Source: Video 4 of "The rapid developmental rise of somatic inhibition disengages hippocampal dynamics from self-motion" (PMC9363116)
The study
The authors use two-photon calcium imaging in non-anaesthetised mouse pups aged 5 to 12 days (P5-P12) to follow activity in hippocampal area CA1 and its relation to the pups' spontaneous movements.

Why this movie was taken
It is the first of three P12 examples centred on the onset of a complex movement (a period of movement lasting at least 2 s, scored from piezo or video recordings); matching P5 examples are centred on twitches. Single greyscale panel. The signal is GCaMP6s (brighter when calcium rises), expressed from a virus with the neuronal hSyn promoter injected into the lateral ventricle at birth, and imaged through a window implanted the same day. Fields were chosen to sample the pyramidal cell layer of dorsal CA1; pyramidal cells and interneurons are not colour-coded here. The pup's exact genotype is not stated. An M in the upper-left corner marks the movement. Acquired at about 9 Hz, about 2 µm per pixel, shown at 2x speed; no clock or scale bar is visible in the frames supplied.

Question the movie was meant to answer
What, if anything, happens to calcium signals in the imaged CA1 cells around the onset of a complex movement at P12?

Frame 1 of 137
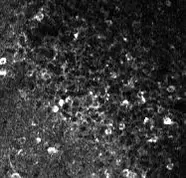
At P12 the CA1 pyramidal layer is a dense sheet of excitatory cell bodies interleaved with interneurons, whose axons deliver GABA onto pyramidal somata and dendrites. Action potentials open voltage-gated calcium channels, and GCaMP6s reports the resulting calcium rise, with a decay of a second or more that outlasts the spikes. Other work in first-week rat pups links spontaneous twitches, through sensory feedback relayed by entorhinal cortex, to hippocampal bursts, and proposes that late-maturing inhibition explains why this changes with age (PMC10217913). The experiment asks whether a longer, complex movement recruits these older neurons, leaves them unaffected or quiets them.

The pup is in the pre-movement baseline, since no M is shown. Many neurons appear as dim rings, because the sensor fills the cytoplasm but is largely excluded from the nucleus, and fine signal between them probably comes from dendrites and axons. A scattered minority of somata are much brighter, including two filled neighbours at the left margin of the dense layer. These may be firing, but strong expression or sensor leaking into the nucleus would look the same, so one frame cannot separate them. The layer shows no field-wide synchronous activity; dark round or elongated gaps are probably unlabelled somata or vessels.

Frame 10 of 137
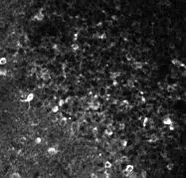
Before any movement mark appears, CA1 neurons are firing individually rather than as a population. The clearest case is a soma in the sparser zone left of the dense layer: it is indistinguishable from background at first, then bright within a few frames and still bright now, with its proximal processes visible too. Such a fast onset and sustained signal fit a spike burst, with calcium entering the soma and dendrites. Its branching and its place in a sparser part of the field could suit an interneuron, but a pyramidal cell is equally possible.

Other somata join at different moments, including two ring-shaped cells at the bottom of the field that light up one after the other, while some cells bright at the start fade as their calcium is cleared. This staggered turnover is the ongoing baseline activity that a movement could add to or suppress. The filled pair at the layer's left margin is still bright but has begun to dim, one cell by about a sixth and the other less. That favours clearance of calcium from earlier firing, although strong expression could add a constant part.

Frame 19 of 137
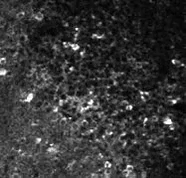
CA1 is still at baseline, with no movement mark, but firing is turning over and a few small neighbourhoods are becoming active together. On the right flank of the layer, a ring-shaped neuron lights up early and stays bright, which fits a spike burst followed by slow calcium clearance and sensor decay. In the sparser upper part, one soma brightens progressively alongside adjacent spots. A cluster inside the dense layer follows last, within the final few frames, as its surrounding neuropil also brightens. Shared synaptic input could explain such local grouping, though some spots may be processes of the same cell.

Meanwhile, a ring cell at the bottom and a soma in the lower middle fade, so recruitment is offset by decay and no field-wide event builds. The branched soma remains bright, suggesting continued firing or slow clearance. The filled pair has now dimmed clearly, and one of the two has begun to open into a ring as its centre darkens; much of its brightness was therefore probably calcium from earlier firing.

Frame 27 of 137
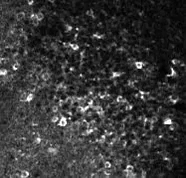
CA1 neurons continue to be recruited at much the baseline pace, still before any movement mark, with scattered cells starting at different moments. At the dense layer's lower left border, a neuron visible as a faint ring brightens steeply within a few frames and stays bright, as expected of a spike burst whose calcium outlasts the firing. Its ring-shaped neighbour follows more weakly. Another ring cell in the sparser upper part rises later over several frames, perhaps from repeated spikes adding calcium faster than it is cleared, along with cells near both lateral edges that switch on abruptly.

A tapered soma with a visible process rises last. Its form could suit an interneuron, but does not identify one. Meanwhile, an earlier active ring cell on the layer's right flank dims. Since most neighbours keep their positions and brightness, a focal shift is unlikely to explain these onsets. They probably reflect ongoing network drive converging on small subsets of cells, rather than a population-wide burst.

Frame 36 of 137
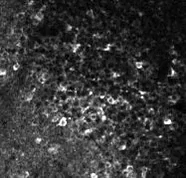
CA1 is still handing activity from cell to cell at baseline, with no movement mark, and the clearest turnover is now within the dense part of the layer. A ring-shaped neuron there brightens first and holds its signal for several frames. A compact soma touching it follows, and a second ring cell nearby rises at about the same time, just as the first begins to fade. The stagger suggests separate spike bursts in neurons that probably share some local input, although contact between cells does not show that one drives the other.

Other recruits are widely spaced: a soma below the dense zone and one at the lower edge light up early and stay bright, while a cell with short processes in the sparser upper part builds more gradually. The lower-middle neuron from the last interval remains bright, whereas its weaker neighbour and a ring cell near the bottom have dimmed. Recruitment and calcium clearance thus remain roughly balanced, with no population burst or general silencing.

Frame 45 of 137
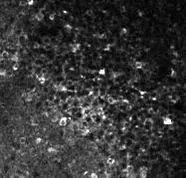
CA1 recruitment becomes more clustered in time, although no movement mark is shown. A ring-shaped neuron left of the dense layer brightens early and stays bright, and another near the left edge follows. Then, in the last few frames, several widely separated somata rise almost together: a compact soma just above the dense zone goes from faint to among the brightest, joined by others in the sparser upper part, while a ring cell near the bottom and the already bright cell at the right edge also strengthen. These sharp onsets fit spike bursts, and their near coincidence may reflect a brief shared input.

Most of the layer does not join, and several earlier cells fade, including the ring cell at the dense layer's upper border and a soma below it, as calcium clears. Fine structure within the dense zone also changes, so a slight focal shift could contribute to the weaker appearances. Nothing here yet ties this small co-active group to movement.

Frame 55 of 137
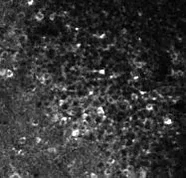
CA1's small co-active group does not grow into a population burst; it breaks up while new cells are recruited one after another, still with no movement mark. A soma in the sparser upper part rises first and a ring cell at the left edge soon after, followed by a ring cell on the right flank of the dense layer. A ring-shaped neuron within the dense layer then brightens steeply, and a soma at the layer's lower border goes from inconspicuous to among the brightest almost at once. These abrupt, sustained rises fit separate spike bursts.

The earlier group decays unevenly: the compact soma above the dense zone stays bright, with a process now clearer, while two cells in the upper part and the bottom ring cell fade. Any shared input was therefore probably brief, with the compact soma firing more or for longer. The ring cell left of the dense layer also dims, so clearance still offsets recruitment before movement.

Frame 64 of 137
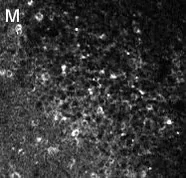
The pup's complex movement has just begun, and CA1 enters it without a population burst. Some recruitment precedes the M, which is present by frame 62: in the sparser upper part, a soma with a short neck-like process goes from a faint streak to among the brightest by frame 60, and a tapered soma nearer the dense layer also strengthens. Sensory feedback from the marked movement therefore cannot easily explain these onsets, although ongoing drive or motor-related input before scored onset could. A pair of stacked rings near the upper left edge begins to brighten just before the M and jumps at frame 64. This fits new spiking, but fine texture across the field is disturbed in that same frame, so tissue motion could contribute to the jump.

Meanwhile, the compact soma above the dense zone and the ring cell within it fade, and the soma at the layer's lower border returns from filled to ring-like. Its fading began around onset, so calcium clearance after earlier firing is the simplest reading. The layer as a whole keeps its baseline signal. Any quieting by inhibition would emerge only slowly through GCaMP6s decay, so it is too early to judge.

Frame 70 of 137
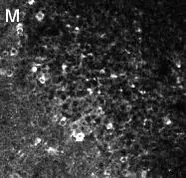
CA1 goes on recruiting scattered neurons just after movement onset, in somewhat tighter succession, but neither a population burst nor general silencing is visible. At the dense layer's lower border, a ring cell touching the already bright one lights up first, then strengthens and stays bright, as expected of a spike burst. A compact soma near the layer's upper left margin follows. Two rings near the left edge, a soma on the layer's right flank and a ring near the bottom become clear later, while the ring cell left of the dense layer regains its signal.

Movement-related input could drive these cells, but similar small groups formed at baseline, so timing alone cannot show it. Fine texture also shifts while the brightest landmarks largely stay put; a slight focal change could therefore bring some of the fainter rings into view.

The ring cell inside the dense layer and a soma in the sparser upper part fade, consistent with calcium clearance. Any inhibition could still be masked by slow GCaMP6s decay.

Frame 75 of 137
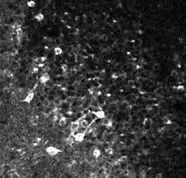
During the marked movement CA1 strongly recruits a few process-bearing neurons, while most of the layer stays quiet. Left of the dense layer, the branched soma that fired early in the baseline and then faded lights up again in the same place, with the same processes, and keeps strengthening. A soma below the layer also builds. On the right side of the dense layer, where a ring cell had been fading, a soma abruptly fills and its long processes light up, consistent with a strong spike burst carrying calcium into dendrites. The M ends after frame 73, about 0.7 s after it appeared at the stated rate. That is shorter than the 2 s definition, so movement may outlast the mark.

The size and branching of these cells would suit interneurons, which at P12 could deliver inhibition onto neighbouring pyramidal cells, but neither identity nor GABA release is visible. Movement-related input may drive them, although the branched cell also fired without it.

Most dim rings do not join, and the stacked rings fade. Fine texture is most unstable now, so a small focal displacement could help to reveal processes or swap the fading ring for a neighbouring soma; fading does not yet demonstrate inhibition.

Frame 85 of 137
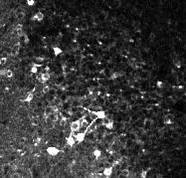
With the movement mark gone, CA1 keeps a small group of strongly active, process-bearing neurons and adds a few more, but overall signal peaks near frame 79, less than a tenth above baseline, and then turns down as new bursts become rarer. At the dense layer's lower border, a soma beside the already bright one emerges from faint processes, builds steadily and fills, and the ring cell above it also strengthens. This gradual rise fits repeated spiking adding calcium faster than it is cleared. Two somata at the lower edge appear next, then one on the right flank. The cell with long processes stays bright, so its firing probably continues or its calcium clears slowly. Some of these cells could be interneurons.

Other changes are abrupt: a ring in the sparser upper part becomes a filled, angular soma as fine texture resharpens, and rings near the left edge regain outlines. Tissue settling may therefore contribute to these, and may exaggerate some new recruits. By the end, texture is as steady as at baseline, yet dim cells through the right and central parts of the layer have weakened by about a tenth. This could be the start of quieting through inhibition or loss of drive.

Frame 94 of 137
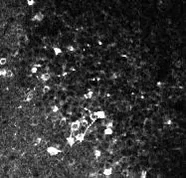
CA1 is now quieting across the layer while a few strong cells stay bright. Dim rings and the neuropil between them weaken steadily, reaching about a tenth below their pre-movement level by now, and more in the upper and right parts. Fine texture is as stable as at baseline throughout, so progressive refocusing does not explain this. Less firing followed by GCaMP6s decay is the better reading, whether caused by inhibition or by falling excitation.

New bursts are far rarer than at baseline, but several start beside the strongest cells. On the right flank of the dense layer, a ring appears beneath an already bright soma, then fills and stays bright, while another ring emerges against the cell with long processes. If that cell is an interneuron, it is not silencing everything it touches. A soma left of the dense zone follows, then a cluster above it, and lastly a soma beside the angular one in the sparser upper part.

The tapered soma left of the dense layer fades together with its process, and one filled soma at the lower border weakens. The long-process cell's upper process dims while its soma stays bright, perhaps because thin processes clear calcium faster.

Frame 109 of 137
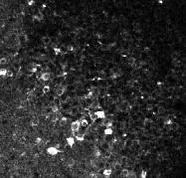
CA1 falls well below its pre-movement activity: dim cells and neuropil across the field lose further signal, reaching nearly a fifth below baseline about 3 s after movement onset, and new bursts become rare. Calcium is also clearing from cells recruited around the movement. Somata in the sparser upper part, left of the dense layer and in the cluster above it fade over successive frames. A filled soma at the lower border shrinks to a bright crescent, and one at the lower edge returns to a ring as its centre dims. The decline is gradual, at stable positions, and weakest in the cell-poor zone below the layer, which fits reduced spiking plus slow GCaMP6s decay better than a focal jump, bleaching or a change in detector gain.

The quieting is incomplete. A ring left of the dense layer sharpens, a small ring within it holds its signal, and the angular soma at the lower border dips, then refills, suggesting renewed firing. The long-process cell's soma stays bright while its processes dim.

Because the signal drops below baseline, clearance of movement-evoked calcium alone cannot account for it. Stronger P12 inhibition would suit this, but withdrawal of the excitatory drive that sustained baseline firing could look the same.

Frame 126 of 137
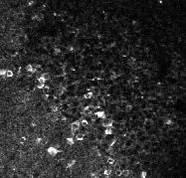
CA1 stays quiet overall while a few small groups resume firing. The layer-wide signal settles about a fifth below its pre-movement level without recovering, yet new bursts become somewhat more frequent than in the preceding lull, at roughly a third of the baseline rate. A ring cell in the lower left and a soma above the dense layer brighten first. A ring below the layer follows, then a tight cluster left of the dense layer, beside a ring that is itself fading. Finally, a ring near the left edge, a soma near the cluster and small rings at the bottom strengthen close together. These rises fit fresh spike bursts, perhaps with brief shared input, and the stable landmarks argue against a large focal shift.

The long-process cell's soma dims only slightly, but its diagonal process fades into background. Somata at the layer's lower border and right flank also weaken or shrink.

The movement was therefore followed by reduced activity rather than shutdown: individual neurons can still fire while most of the population remains suppressed or undriven. Inhibition would fit, but no inhibitory signal is visible.

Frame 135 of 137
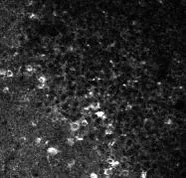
CA1 ends the movie with activity still depressed: about 4 s after movement onset, dim cells and neuropil remain about a fifth below their pre-movement level, and only scattered neurons start new bursts, with no M shown. A cell near the left edge lights up first and then weakens slightly. A soma touching a ring cell near the bottom follows, rising within a few frames and staying bright, then one in the upper left, and finally a soma at the bottom edge. A ring cell at the dense layer's left border partly recovers.

Clearance runs alongside. A tapered soma at the lower border fades steadily, the filled soma on the right flank opens into a ring and weakens, and the ring above the dense layer breaks into faint spots. Their separate timing fits individual decay better than a shared focal shift.

This trial thus shows no movement-locked population burst, but a delayed and lasting reduction of activity that spares some cells. That is what feedforward or recurrent inhibition recruited by movement would produce, although lost excitation or a change of behavioural state would leave the same calcium trace. Whether it is reproducible needs averaging over many movements.

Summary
In CA1, action potentials admit calcium, which GCaMP6s reports and which outlasts the firing. Most images are shown twice, so the 137 frames hold 73 distinct images, about 8 s at 9 Hz.

Through baseline (frames 1-60), scattered neurons fired in turn as others cleared calcium, and field-wide signal stayed nearly flat. A small co-active group formed around frame 45 and broke up. The M was shown in frames 62-73, about 0.7 s; some recruitment had already begun, and no population burst followed. From frame 66 to 85 a few cells, several with processes, became very bright, and mean signal peaked less than a tenth above baseline near frame 79. The layer then quieted: dim cells and neuropil lost about a fifth of their pre-movement signal by frame 117 and had not recovered by frame 135. New bursts fell to about an eighth of the baseline rate (frames 99-119), then partly returned.

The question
Yes, for this trial: complex movement is followed by a delayed, widespread and lasting decrease of calcium signal below baseline, not a population burst, with a small group of cells strongly active. The drop emerges about 1.5 s after onset, continues for some 2 s and is deepest in the cell-rich and upper parts. Fine texture was disturbed around the movement and did not quite return to its earlier pattern, so some individual changes may be focal. However, texture was stable during the decline, and baseline was steady, which argues against refocusing or bleaching as its cause. The two companion P12 movies also end up about 15-30% below their pre-movement signal, whereas two P5 twitch movies rise by roughly 50-100%. A switch from excitation to net quieting with age is therefore well supported in these examples. Inhibition is the leading explanation, since hippocampal inhibitory circuits mature late (PMC10217913), but the movie shows neither GABA release nor cell identity; reduced excitation remains possible.

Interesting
1. A few process-bearing cells brightened just before the layer dimmed (frames 72-94). They could be interneurons inhibiting pyramidal cells. One, left of the dense layer, had also fired at baseline without such dimming, so it is not movement-specific or sufficient alone. Confidence: high for the order, low for identity and cause. Test: add a red interneuron marker, then silence those cells during movement.

2. The long-process cell's soma stayed bright from frame 75 to 135, about 3.5 s, after its processes dimmed. It may keep firing, or clear calcium slowly; display saturation hides its early decay. Confidence: high for persistence, low for firing. Test: targeted electrical recording during imaging.

3. Neighbouring neurons repeatedly became active close together, at baseline (frames 19, 36) and later (85, 126). They may share inputs, perhaps through common lineage or gap junctions, though overlapping processes or contaminating signal could mimic this. Confidence: low to moderate. Test: compare correlations with distance against shuffled data after neuropil correction, then use clonal labelling and paired recordings.

